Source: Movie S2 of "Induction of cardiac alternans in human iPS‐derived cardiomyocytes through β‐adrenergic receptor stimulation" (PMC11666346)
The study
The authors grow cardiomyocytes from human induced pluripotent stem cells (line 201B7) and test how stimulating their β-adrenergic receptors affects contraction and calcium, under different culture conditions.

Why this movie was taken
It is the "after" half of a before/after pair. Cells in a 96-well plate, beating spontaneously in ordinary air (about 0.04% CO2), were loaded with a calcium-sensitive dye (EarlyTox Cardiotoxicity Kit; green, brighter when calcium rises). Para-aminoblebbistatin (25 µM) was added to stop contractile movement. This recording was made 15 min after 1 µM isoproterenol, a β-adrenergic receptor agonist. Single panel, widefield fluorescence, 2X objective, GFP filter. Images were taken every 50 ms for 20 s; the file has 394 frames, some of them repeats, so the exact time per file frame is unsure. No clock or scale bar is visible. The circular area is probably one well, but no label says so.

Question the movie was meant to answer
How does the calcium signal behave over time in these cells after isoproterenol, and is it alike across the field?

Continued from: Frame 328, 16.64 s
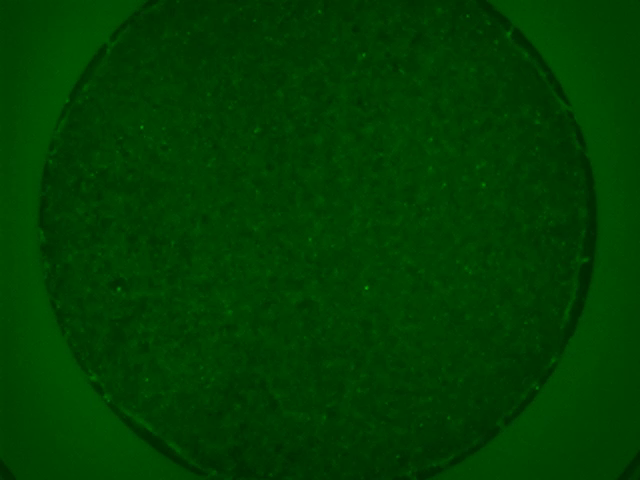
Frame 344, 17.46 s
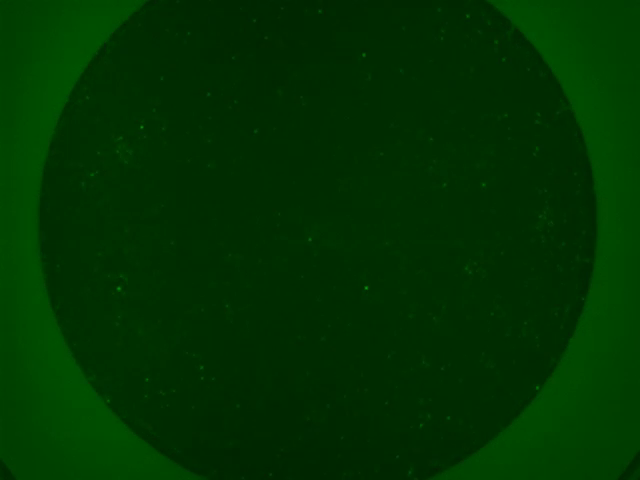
The cardiomyocytes complete the fourteenth transient, then rest. It peaks about a tenth lower than the thirteenth but lasts longer, as every even beat has so far. The dye is similarly bright at 16.64 and 16.79 s, still holds over 60% of the usual peak rise at 16.90 s, and has lost most of it by 17.05 s. The high phase followed by a steep fall suggests that calcium entry during the action-potential plateau offsets removal until repolarisation, after which SERCA and sodium-calcium exchange dominate. That plateau is probably longer in the weaker beats. A similar pattern, lower transients with a prolonged shoulder alternating with taller, brief ones, appears in the authors' recording of cardiac sheet tissue after isoproterenol, so it is not peculiar to this well. Voltage was not measured in either recording.

The leading side again keeps a glow at 17.05 s, with little left at 17.20 s, which supports its longer transient. The sheet is then quiet through 17.46 s, with no stray release. Because weak beats have been followed by the longer cycle, about 1.30 s, the next beat is due near 17.9 s.

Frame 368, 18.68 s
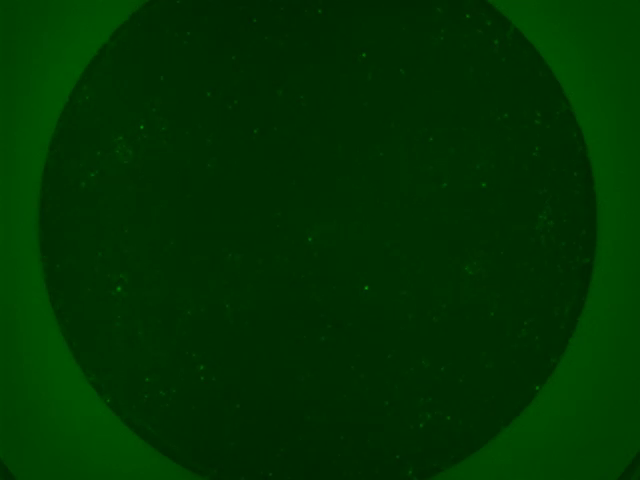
The cardiomyocytes rest, fire a fifteenth shared calcium transient and clear it. The sheet is still at baseline at 17.86 s. At 17.91 s the leading side is about two-thirds of the way up and the opposite side about a third, and by 17.96 s all of it is bright. It is about two-thirds recovered by 18.27 s and near rest from 18.47 s. Fourteen cycles average about 1.26 s, or 47-48 beats per minute.

The onset comes about 1.31 s after the fourteenth beat, as expected after a weaker, longer transient, and the fifteenth is strong again. The last three cycles average about 1.28 s because two of them are long ones, so this is alternation rather than slowing.

At 18.27 s the residual signal is again uneven, about 60% of the peak rise on the leading side and under 30% elsewhere, consistent with its longer transient. The dark patch beside the fixed speck stays dark throughout, while a small arc of signal bordering it persists at rest. That probably marks damaged, dye-rich or calcium-loaded cells around a gap. The arc sends out no wave between beats, so it shows no sign of acting as a second pacemaker.

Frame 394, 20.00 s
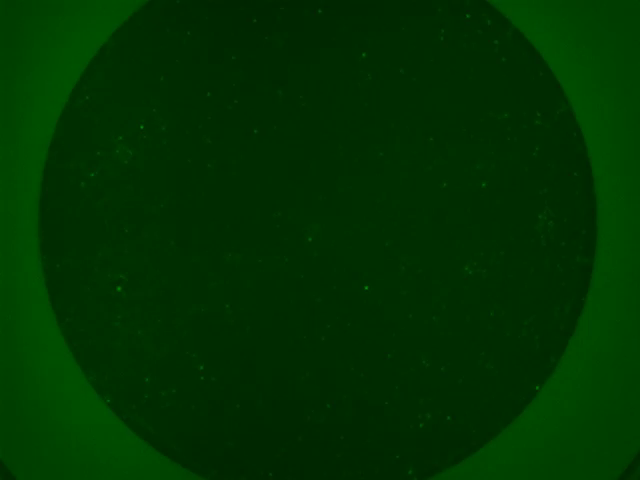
The cardiomyocytes fire a sixteenth shared calcium transient, a weaker one, and return to rest as the recording ends. At 19.13 s the leading side and its edge cells are over halfway up, the centre about a third and the opposite side about a fifth. All of it is bright by 19.19 s, with the leading side again keeping the most residual glow at 19.54 s. Calcium is near baseline by 19.80 s and stays low through 20.00 s.

Fifteen cycles average about 1.26 s, or 47-48 beats per minute, and the last, following a strong beat, is a short one of about 1.23 s. The whole sheet joins every beat, with no visible stray waves, and strong and weak transients have alternated without a break. A fixed pacemaker region at or near the leading side and gap-junction coupling probably explain the synchrony, while slower SERCA uptake or a longer action potential may prolong transients in the patch of cells near it. Compared with the recording before the drug, the cells fire about 2.6 times as often and their transients are about half as long. That fits β-adrenergic stimulation, although the faster rate itself may account for part of the shortening.

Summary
The human iPSC-cardiomyocytes work as one coupled, self-firing sheet, completing sixteen shared calcium transients in 20 s. Upstrokes run from about 0.23 s to 19.15 s, averaging 1.26 s per cycle, or 47-48 beats per minute. As in other cardiomyocytes, each transient probably reflects L-type calcium entry triggering sarcoplasmic reticulum release, followed by removal through SERCA and sodium-calcium exchange. Resting signal returns to the same level before each beat, so the load is cleared without visible build-up.

The beats alternate. Odd transients are about 10% taller and last about 0.29 s at half height; even ones last about 0.34 s. The cycle is about 1.22 s after a strong beat and 1.30 s after a weak one, with two intervals blurred by repeated frames. The same side leads every beat (clearest at 2.75, 9.01 and 12.77 s), and excitation crosses the sheet within about 0.05-0.1 s. A fixed pacemaker at or near that side, with gap-junction spread, is the likeliest explanation. No stray waves or missed beats appear.

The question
Calcium rises and falls regularly and synchronously, without drift in mean rate but with a steady strong-weak alternation. Nearly the whole sheet joins each beat (4.02 s) and rests between (20.00 s). It is not fully alike: a patch near the leading side recovers about 0.1 s later than the rest (14.45 s), and small spots stay dark. In the recording of apparently the same well before isoproterenol, the cells fire every 3.3 s (18 beats per minute), with transients of about 0.64 s and slightly smaller dye change. The cells therefore beat about 2.6 times as often after the drug and clear calcium about twice as fast. That fits a β-adrenergic response through cAMP and PKA, but faster beating alone shortens transients, and without a vehicle control the drug's share cannot be isolated. The 50 ms sampling and repeated frames prevent exact conduction speed or rise time.

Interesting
First, weaker transients are the longer ones. If the longer transient reflects a longer action potential, this would be the electromechanically discordant form of alternans (PMC3390356). Incomplete recovery of release after the shorter cycle may weaken the next beat, and the longer transient may then delay the following one; equally, the pacemaker may impose the timing. The pre-drug recording shows no alternation in peak height, and the authors' cardiac sheet tissue shows a larger version only after isoproterenol. I am confident in the pattern, not its cause. Simultaneous voltage and calcium imaging with fixed pacing at both rates would separate drug, rate and pacemaker timing.

Second, the patch near the leading side starts first, recovers last, and has the least alternation in height. Its transients were already longer before the drug (about 0.87-0.91 s against 0.55-0.66 s), so isoproterenol did not create this. A longer action potential or slower SERCA uptake could; voltage imaging and regional phospholamban and SERCA staining would tell.

Third, bright specks are not one class. Many brighten as much as, or more than, the sheet around them and may be living, dye-rich cells or sit above responding ones; a few, including a cluster in the slow patch, barely change and are probably dead cells or debris. Viability staining at higher magnification would test this.

